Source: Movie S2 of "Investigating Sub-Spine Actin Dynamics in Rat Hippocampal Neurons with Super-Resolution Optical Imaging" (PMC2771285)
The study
The authors use PALM-based single-molecule tracking of actin to study how actin filaments move and turn over in dendritic spines of cultured rat hippocampal neurons. They first try the method on other cultured cells.

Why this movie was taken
It is part of the validation of the method, in a lamellipodium, where actin has been studied extensively. The cell is a cultured Xenopus melanophore (the caption says melanocyte), with no drug treatment mentioned, expressing actin fused to EosFP, a protein that 405 nm light converts from green to red fluorescence. Only a few molecules are converted at a time. Actin in filaments appears as focused spots; freely diffusing monomers blur out and are not detected. Single panel, greyscale. The beginning shows the overall signal from activated actin molecules; red lines are trajectories of individual molecules. Unless otherwise stated, images were taken every 2 s with 400 ms exposure; playback is 80 times real time. No clock or scale bar is visible in the supplied frames.

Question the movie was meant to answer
Do single actin molecules in the lamellipodium region move, and if so in which direction and how, across the region?

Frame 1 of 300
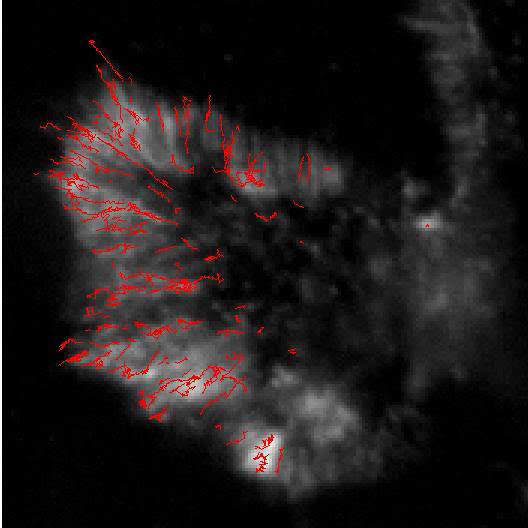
The melanophore has spread a broad, fan-shaped lamellipodium, a thin sheet supported by a dense actin filament network. In lamellipodia studied elsewhere, filaments elongate mainly at barbed ends facing the membrane, in networks branched by Arp2/3. Membrane resistance and myosin II pulling from behind drive the assembled network rearward, while cofilin-assisted disassembly returns monomers for reuse. An actin subunit held in a filament should therefore ride inward with the network, whereas a free monomer diffuses too fast to form a spot in a 400 ms exposure. Following sparse converted actin-EosFP molecules tests whether filament-bound actin really moves this way.

Here the pooled actin signal is strongest in a band behind the curved margin, and it falls off toward the cell interior. Faint radial ribs cross the band; they may be bundled or aligned filaments, but if this image adds up molecules over time, a subunit creeping along one path would draw the same rib. The overlaid trajectories already summarise molecules tracked over time. Many run roughly perpendicular to the nearest edge, turning with it around the fan, so motion appears organised by the local margin rather than random. Tracks in the interior are few and short, and a bright patch on the lower flank holds compact, tangled ones. This still image gives the axis of movement but not its direction, so inward flow remains a prediction.

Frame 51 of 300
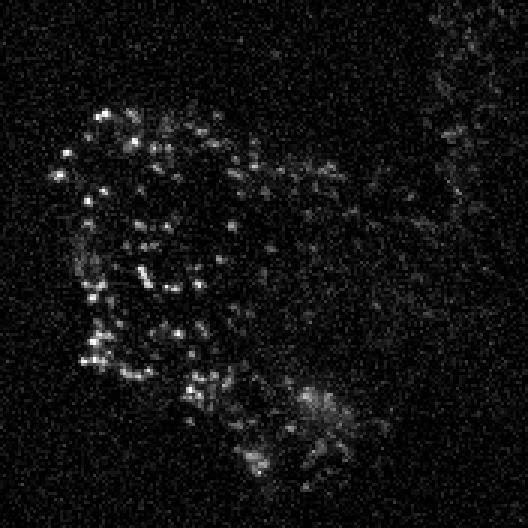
The pooled view has given way to individual actin-EosFP molecules, so the loss of the continuous band reflects sparse labelling rather than network disassembly. Since free monomers blur out, each sharp spot is probably an actin subunit held in a filament for most of the exposure. These subunits crowd along the curved front and both flanks of the lamellipodium, with others scattered well behind the edge and few distinct ones in the cell interior. Filamentous actin therefore spans the depth of the sheet.

The concentration near the margin fits assembly there, where converted monomers would be recruited to growing barbed ends, but conversion of subunits already in filaments would also mark a dense network. Subunits deeper in the sheet may have been carried inward or converted in place. Elongated spots, and the hazier patches on the lower flank, probably contain several unresolved molecules, so they need not be single filaments. One such snapshot still gives no direction of travel.

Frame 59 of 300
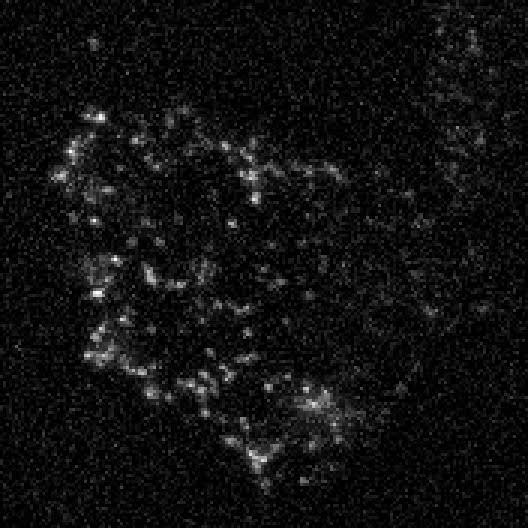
Actin in the network behind the front margin is now beginning to show inward movement, while some deeper actin stays almost still. Several spots along the leading front stay visible for most of this 16 s, and all creep toward the cell interior in small, same-direction steps. By contrast, a spot well behind the upper front hardly moves. This is the first directional evidence supporting the predicted retrograde flow, with subunits riding in a network pushed back from the membrane, but such short paths cannot yet establish it for the whole fan.

Most other spots fade, appear or flicker, probably through blinking, bleaching and fresh conversion, as well as filament turnover; these cannot be separated here. The elongated patch deeper in the sheet dims, brightens again and shifts inward about as far as many subunits nearer the edge, so it belongs to the flowing network rather than to an anchored structure. Its shape probably comes from two or more converted molecules lying close together. The margin itself shows no clear advance or retreat.

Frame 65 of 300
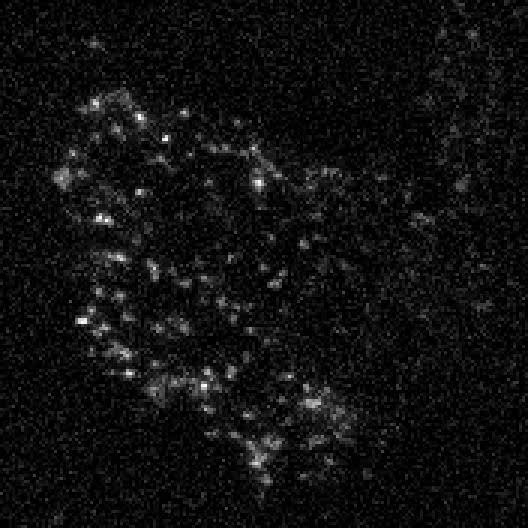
Actin-EosFP near the front continues to creep inward, and subunits on the upper flank now appear to do the same in a different direction. Behind the front, a few spots persist through most of the interval and shift slightly toward the cell interior. On the upper flank, a compact cluster and a smaller spot beside it drift away from their own margin. Because these paths converge, whole-cell or stage drift is an unlikely explanation. They fit subunits held in a network moving rearward from the local edge, although each step is smaller than the localisation scatter and only the sum of several steps is convincing.

The elongated patch deeper in the sheet persists and keeps pace with the actin nearer the front, so the flow already extends some way behind the edge at nearly full speed. The isolated deep spot disappears at once, and new spots appear near the lower front. Bleaching or filament disassembly could explain the loss; fresh conversion or incorporation could explain the gains. The margin shows no clear advance over these 12 s, so any assembly there is probably being offset by rearward flow.

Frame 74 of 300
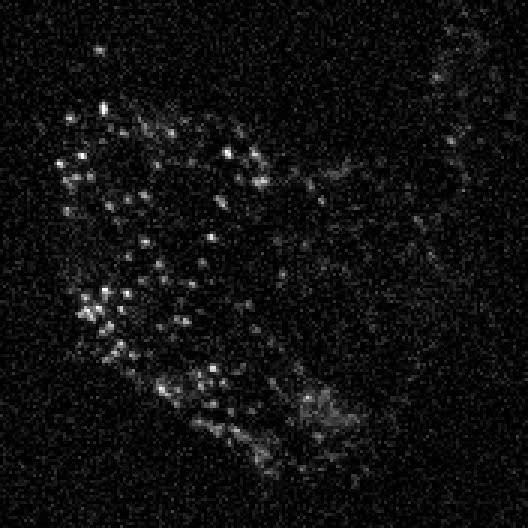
Filament-bound actin near the margins keeps moving inward, while some deeper actin is clearly anchored or very slow. The clearest mover is an isolated spot just beyond the upper flank, which creeps toward the cell in small, steady steps. It probably rides in a thin protrusion or a sparsely labelled part of the sheet, though its attachment is not visible. Behind the lower front, another spot persists for most of the interval but shifts inward only about as far as the localisation error.

A subunit deeper in the sheet stays bright and essentially fixed over much of the same interval. That contrast argues against stage drift and suggests that flow slows away from the edge, perhaps through adhesion coupling or crosslinking. The nearby elongated patch separates into two neighbouring spots, supporting the earlier idea that it contained several molecules. Denser spots at the lower front may reflect new incorporation, fresh conversion or blinking; they do not show that the edge is advancing.

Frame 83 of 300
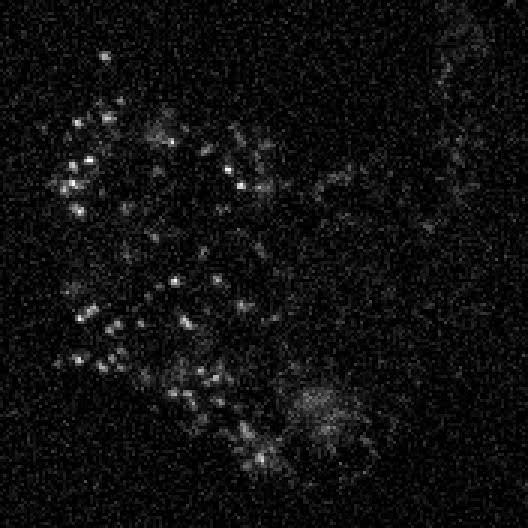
Retrograde flow now looks shared by much of the front network, rather than being the behaviour of a few isolated subunits. Several neighbouring actin-EosFP spots along the upper front and flank persist and shift inward together, and the isolated spot beyond the flank continues its steady creep. This coherence is what a crosslinked network under common forces would produce; unlinked filaments would probably diverge.

The movement also reaches farther back than earlier pairs showed. One subunit well behind the front advances toward the interior in repeated small steps, and a deeper one at similar height moves less. The fixed deep subunit stays put for most of the interval before vanishing, probably by bleaching, although filament disassembly is possible. Inward motion therefore probably slows with depth, perhaps as adhesions or crosslinks resist it, but nearby subunits can differ.

The central front behaves differently from its neighbours. Its last sharp subunits move inward and none appear behind them at the edge, so the outermost filament-bound actin there now lies well inside its starting position, with only a diffuse glow left in front. Assembly at this stretch has probably paused, or the edge has lifted out of focus; bleaching alone should thin the upper and lower fronts equally.

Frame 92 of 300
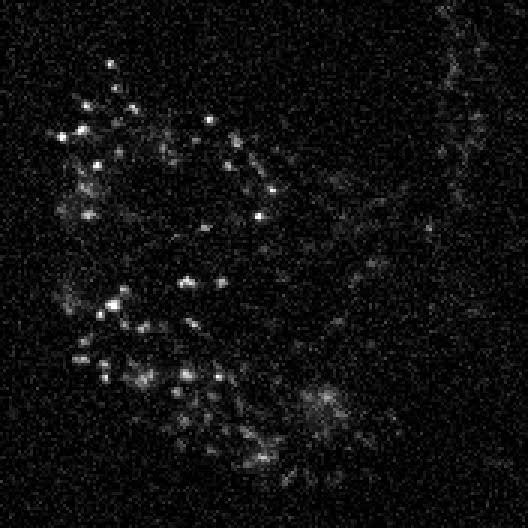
Retrograde flow continues across the fan, with each region moving away from its own edge. An actin subunit behind the front stays visible throughout and steps toward the cell interior. Subunits on the inner part of the upper flank shift mainly away from that flank, as does the isolated spot beyond it. These differing directions fit filaments carried rearward in a shared network, and stage drift cannot produce them.

A bright subunit well behind the front now travels about as far inward as the one near the edge, although it elongates along the way and may include a second converted molecule. The neighbouring elongated patch also advances, but more slowly. This weakens my earlier suggestion that flow simply slows with depth. Local differences in adhesion or crosslinking are a better guess, though the movie labels neither.

The outer part of the central front now holds no lasting sharp spot, only haze, while the fronts on either side stay full. Filament-bound actin has moved out of this stretch without being replaced, or the sheet there has lifted out of focus. The newly bright spots at the upper front could be fresh incorporation or simply fresh conversion.

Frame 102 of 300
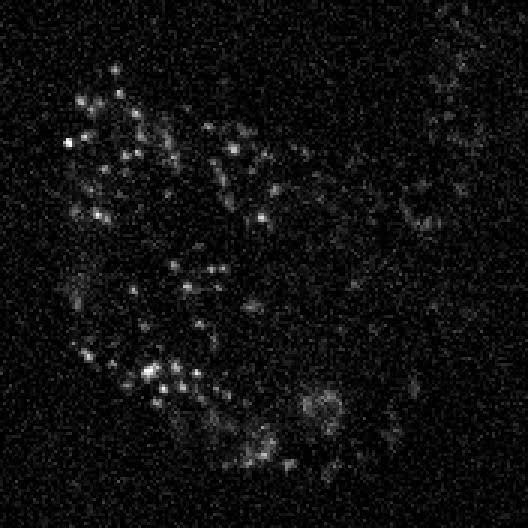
Retrograde flow now shows a clearer gradient with depth. Several actin subunits along the upper front, including the isolated one beyond the flank, persist and shift together inward and away from that flank. Behind the central front, another takes small, steady steps toward the cell interior, and one at mid-depth travels nearly as far. On the lower margin, a subunit moves inward with a slight drift away from that edge, so the paths still converge, as expected of filaments carried back in a shared network.

Deeper actin lags. The bright subunit toward the inner upper flank barely shifts, and one that lit up early in the interval deep in the sheet hardly advances while it fades. I gave up the slowing-with-depth idea too readily last time; it holds broadly, with local exceptions. Weaker pushing far from the edge, or firmer coupling to adhesions and other actin, could explain it. The cluster brightening on the lower flank may reflect conversion as much as assembly.

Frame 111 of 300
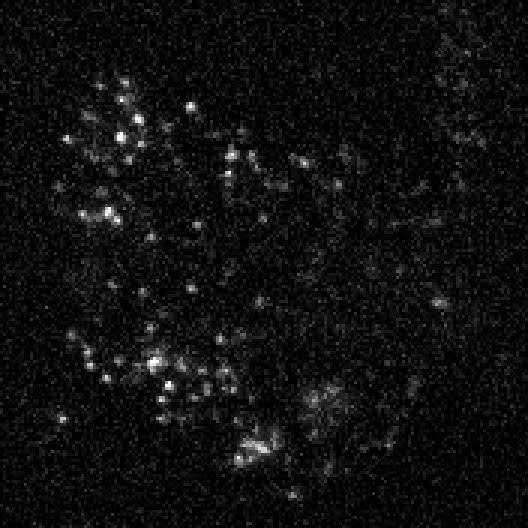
Retrograde flow now grades from faster near the margin to almost stopped deep in the sheet. Behind the upper-central front, one member of a close pair of actin subunits steps inward steadily, and a lone subunit farther back covers nearly the same distance over roughly 18 s. A subunit at greater depth travels about half as far, while a deep one, visible intermittently at nearly the same position, barely moves, so it is probably held by adhesions or stable actin structures. Upper-flank subunits still shift away from their edge and lower-flank subunits away from theirs, so the paths continue to converge.

This slowing has a consequence: actin carried inward should pile up where flow decelerates unless filaments disassemble along the way. The pooled signal fell off toward the interior, so net disassembly probably recycles monomers, although the movie does not measure it. A brief bright group in mid-sheet came and went, as expected of blinking, bleaching or rapid turnover.

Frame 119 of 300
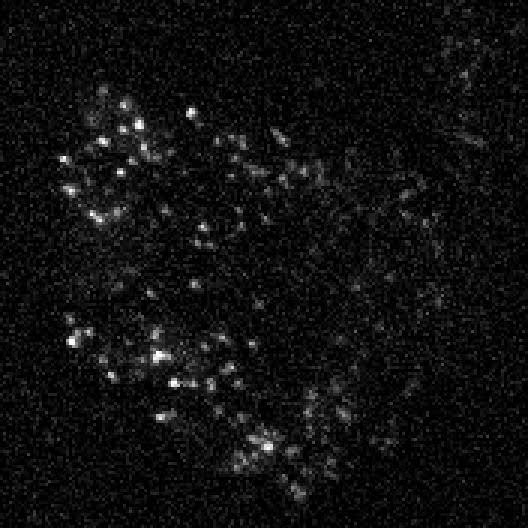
Retrograde flow continues, and neighbouring actin subunits now show that the network carries them as a linked sheet. In mid-sheet, one persistent subunit is joined by a second early in the interval; both creep inward by nearly the same amount and keep their spacing, as crosslinked filaments would. Nearer the front, a newly visible subunit takes repeated small inward steps over about 14 s. The isolated subunit beyond the upper flank again shifts away from its edge, while a bright lower-flank subunit moves inward and slightly away from its own.

Flow also differs sideways. At a depth similar to the pair, another subunit in the central sheet barely moves until a slight shift at the end, so depth alone does not set speed; local anchoring is a plausible cause. A fainter, deeper one is also nearly still.

Behind the upper flank, several subunits light up briefly in an inward-running row, possibly along a bundle, then fade. Bleaching or blinking explains that loss as readily as disassembly.

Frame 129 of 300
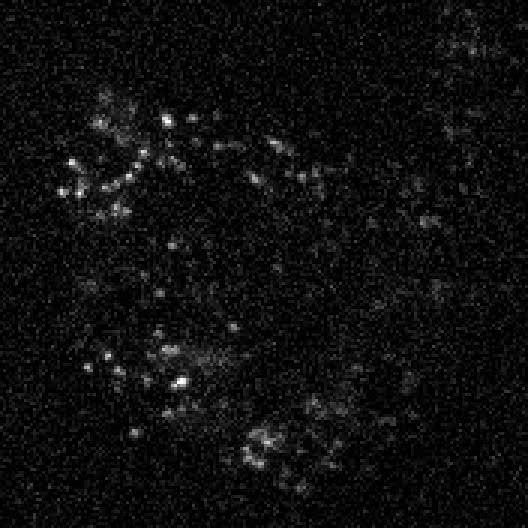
The retrograde flow now carries a whole stretch of network as one sheet. Behind the upper front, about four actin subunits form an oblique row that persists for most of the interval. They creep inward together with little change in spacing, the end nearest the upper flank moving more directly away from that flank. Crosslinked or bundled filaments would hold neighbours in register like this. The row may lie along a bundle, or be a chance alignment within the meshwork.

Elsewhere, a subunit at the upper front margin and another in the central sheet each cover a similar inward distance in about 20 s, so flow need not slow over the outer sheet. Two lower-flank subunits also move inward, the outer one slightly away from its edge. Deeper, a subunit behind the upper flank barely shifts, and the dense lower cluster stays in place, consistent with stronger anchoring there.

Several subunits at the outer lower front disappear, but bleaching could explain this without filament disassembly.

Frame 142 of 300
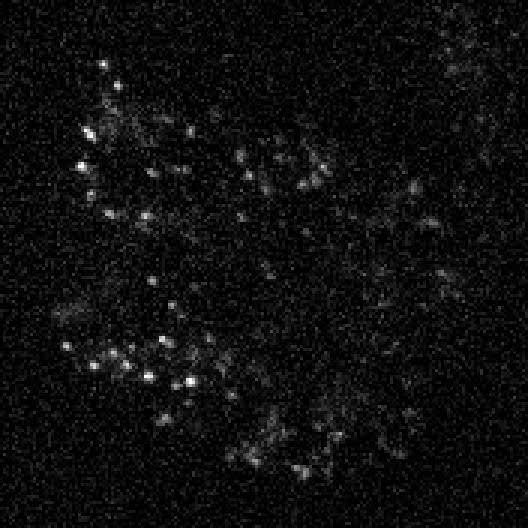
Retrograde flow continues at a fairly even pace, and the lower front now shows network linkage more clearly. Three neighbouring actin subunits there persist and creep inward together, roughly keeping their triangular arrangement. A brighter subunit behind them and a lone one in the central sheet cover similar or slightly larger distances over about 26 s, so the flow slows little across this part. Beyond the upper flank, a close pair moves almost straight away from that edge, as subunits carried from different margins should.

The brighter member of that pair stays strong and then vanishes between closely spaced observations, while its neighbour continues. That abrupt loss fits single-molecule bleaching or blinking, although filament disassembly remains possible. The oblique row behind the upper front broke up within a few seconds, so its being a stable bundle is unproven.

Deep actin near the inner upper flank advances only slightly. New subunits at the outer upper corner could reflect local protrusion or fresh conversion. A diffuse patch at the lower front may be an out-of-focus ruffle.

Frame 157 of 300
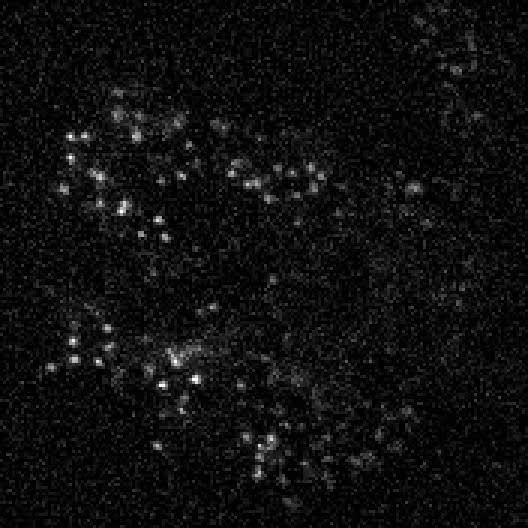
Retrograde flow now stands out in a trio of actin subunits behind the upper-central front. They creep inward together for about 20 s, broadly keeping their triangular arrangement, as expected of filaments linked in one network. The outermost subunit gains slightly on the inner ones, which may mean local compression, but the difference is close to localisation error. A brighter subunit nearer the edge and one in the lower-front group travel inward at similar rates.

Flow is not uniform: a deeper subunit in the central sheet makes almost no inward progress and only edges sideways, so that actin is probably more firmly anchored. Along the inner upper flank, subunits shift mainly away from their own edge, keeping the converging pattern.

The lower-front tip is extending. Late in the interval a subunit appears beyond every earlier one there and then moves inward, so filaments now reach farther out although the network is flowing back. Assembly at this tip must outrun its flow, which is slower than at the upper and central fronts. The two subunits at the outer upper corner instead move slightly inward before fading, giving no support to the protrusion I suggested there.

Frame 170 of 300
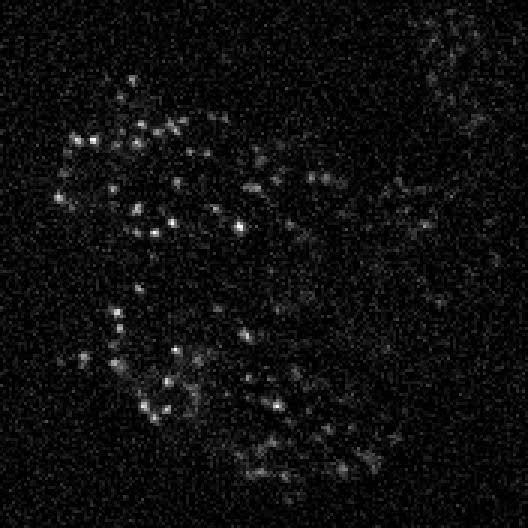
Retrograde flow continues, and the mid-sheet now gives the clearest view so far of flow dropping with depth. Two subunits behind the upper-central front, the bright one and the upper member of the earlier trio, advance steadily for about 26 s and keep their spacing, as linked filaments would. A lone subunit between the upper and lower fronts moves at nearly the same pace. Another at its level but closer to the interior travels less than half as fast, so the gap between them narrows. Farther in, one subunit of a newly visible pair is essentially fixed and the brighter one only creeps.

Network entering this zone must therefore compress or lose filaments; disassembly is more likely, given the weak interior pooled signal. In spreading fibroblasts, flow drops abruptly where nascent adhesions form [PMC2535565], so adhesions could set the slower speed here, though none are labelled.

Just above the lower-front tip, the outermost sharp subunits now lie much farther in than in the previous interval, while the tip itself stays extended. As at the central front earlier, actin flows away from this stretch and is not replaced, so a notch is opening in the margin.

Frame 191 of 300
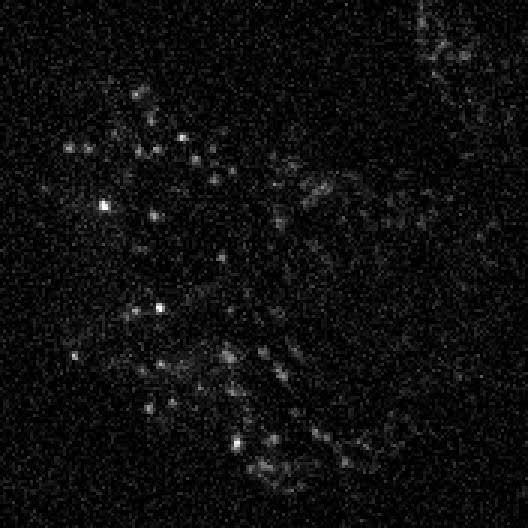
Retrograde flow continues at a steady pace. A closely spaced pair of actin subunits in the central sheet goes dark, then appears farther inward along the same path with the same spacing. If it is the same pair, as the matching arrangement suggests, both subunits stayed in linked filaments and merely blinked, so a vanished spot does not by itself mean disassembly. A subunit behind the upper front and another between the two fronts also make small inward steps over about 20 s before disappearing.

Farther in, a spot reappears several times near one place, shifting slightly sideways but hardly inward. It probably marks actin anchored by adhesions or crosslinks, although successive molecules could contribute. This again supports slower inward flow with depth.

The stretch between the central front and the lower-front tip has now lost its sharp outer subunits. The last ones there kept moving inward and none replaced them, leaving the tip as a projection beside a widening notch. Assembly has probably stopped along this stretch, while neighbouring fronts still show subunits at their edges. A hazy arc behind the lower front persists for tens of seconds, perhaps a ruffle or dense unresolved actin.

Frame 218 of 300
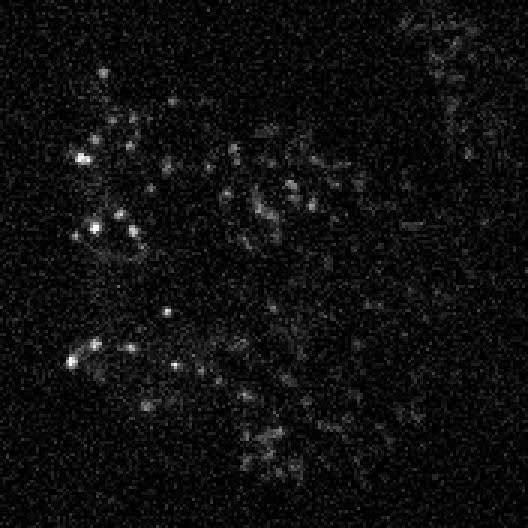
The central front regains filament-bound actin while retrograde flow continues elsewhere. About halfway through the interval, haze gathers where the outer central sheet had been almost empty, and within about 20 s it gives way to sharp subunits that run inward, some nearly twice as fast as the upper front. New sheet may have grown here, or a lifted edge may have settled back into focus; the membrane is not labelled, so the movie cannot decide. Cells on flat substrates do repeatedly form and withdraw lamellipodia [PMC3914813].

At the lower-front tip, a bright subunit creeps inward in small steps. At the upper front, a close pair also drifts inward, its brighter member changing as molecules blink or are replaced. A subunit at the outer upper corner shifts slightly inward and away from its own edge, preserving the converging pattern.

Short curved streaks appear beside the tip subunit, behind the upper front and deeper in the sheet. They probably contain several unresolved molecules along bundles or folds. The notch beside the lower tip stays empty throughout, though subunits still light up on both sides, so it reflects lost network or a withdrawn edge rather than sparse conversion.

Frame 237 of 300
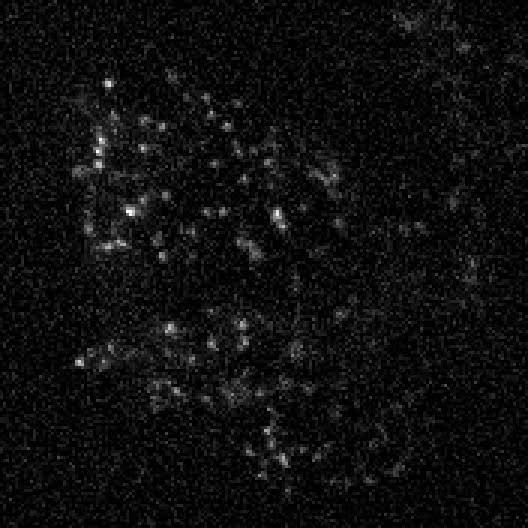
Retrograde flow continues along the outer margin and now carries the newly refilled central front inward as well. The actin subunit at the outer upper corner stays visible for roughly 38 s, creeping inward and more strongly away from its own edge. At the lower-front tip, the bright subunit also moves inward, and the neighbour behind it keeps pace or gains slightly before dimming. In the upper-front pair, one member disappears while the other advances and then slows. These subunits come from differently oriented edges, so their paths still converge.

Behind the central front, subunits travel inward faster than those at the upper front. A freshly grown network gripped by few adhesions would flow this way, but that is a guess. Groups of subunits brighten and fade in the upper mid-sheet, yet the total number visible stays roughly level, so this is ordinary blinking and conversion. The notch between the central front and the lower tip remains without sharp subunits, and its signal has sunk close to that outside the cell; the actin edge has withdrawn there.

The elongated patch deep in the sheet changes brightness but barely advances, consistent with anchored actin. The curved streaks behind both fronts disperse or fade within seconds, further weakening the idea of lasting bundles.

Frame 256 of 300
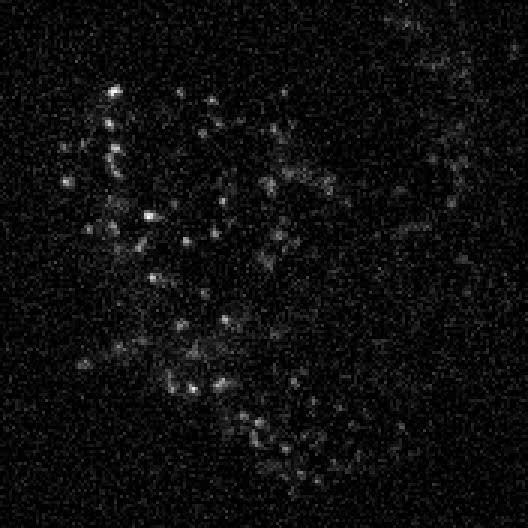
Retrograde flow continues at a similar pace in the outer and middle sheet. One mid-sheet actin subunit, visible from early in the interval, moves inward in small steps for about 26 s. An upper-front subunit covers a similar distance before it is lost. The outer-corner subunit persists, still moving inward and away from its own edge.

The bright subunit behind the upper front dims, then returns farther inward along a matching path. This is probably blinking in a filament that kept moving, though a second molecule could produce the same sequence. The lower-front tip subunit shifts inward early and then nearly stalls, so even actin near the margin may locally resist flow.

The lower flank beside the tip is now drawing in: its outermost subunits end the interval closer to the interior than they began, and none appear outside them. With the notch still empty on its other side, the tip is left as a narrowing projection. Such narrowing fits assembly failing on both sides while flow goes on.

Deeper in the sheet, the elongated patch shifts inward and fades; a similar patch later appears farther in. If it is the same structure, I was too firm in calling it anchored. An arc of deep actin forms and breaks up within seconds.

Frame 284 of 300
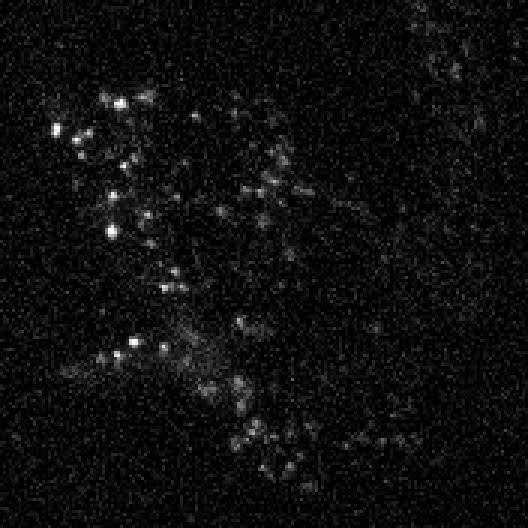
Retrograde flow continues, and this interval gives one of the clearest tests of linkage. The bright mid-sheet actin subunit behind the upper-central front and a neighbour deeper in the sheet creep inward along nearly parallel paths, roughly keeping their spacing, until the bright one vanishes after about 28 s. Its neighbour continues for roughly another 20 s, so the loss is more likely bleaching or blinking than local network collapse. The outer-corner subunit persists for about 56 s, moving mainly away from the upper flank, so paths still converge.

The margin changes shape meanwhile. The outermost subunits of the central front move inward and are replaced only thinly, and the lower flank keeps withdrawing, so the lower tip stands out as a thin spike. At the upper front, by contrast, a subunit appears farther out than its neighbours and then moves inward. Local protrusion and assembly could have placed it there, but so could conversion in an existing filament.

Deep behind the upper flank, an elongated streak dims, breaks up and reappears at about the same depth. That recurrence weakens my view that deep actin streaks are merely chance conversion; a slow, anchored bundle sampled by successive molecules is plausible here.

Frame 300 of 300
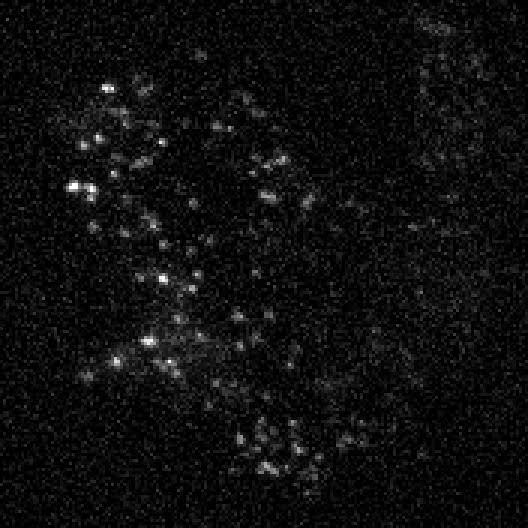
Retrograde flow persists to the end, and separate parts of the front still move at nearly the same pace. The bright actin subunit behind the upper-central front, a neighbour nearer the flank and a third in the central sheet advance in parallel for about 20 s, holding their spacing as subunits in a linked network would. The bright one then dims abruptly in its last few seconds, as a bleaching or blinking molecule would. A close pair near the outer upper corner moves inward and away from its own edge, so paths still converge.

Two subunits light up at the front margin midway and the outer one creeps inward. They could be newly assembled, but conversion is not excluded. An oblique streak behind the front lasts only seconds, whereas the deep actin arc behind the upper flank recurs with little net advance.

Overall, filament-bound actin moves inward from each local edge, at similar speed across much of the outer sheet and much more slowly deep inside. The flow outlasts the outline: the once convex front now runs obliquely inward from the upper front to a notch, with the lower tip left as a spike. Flow thus continues where the edge advances and where it withdraws; local assembly probably decides which. Myosin pulling, membrane resistance and disassembly remain inferences, since none was measured here.

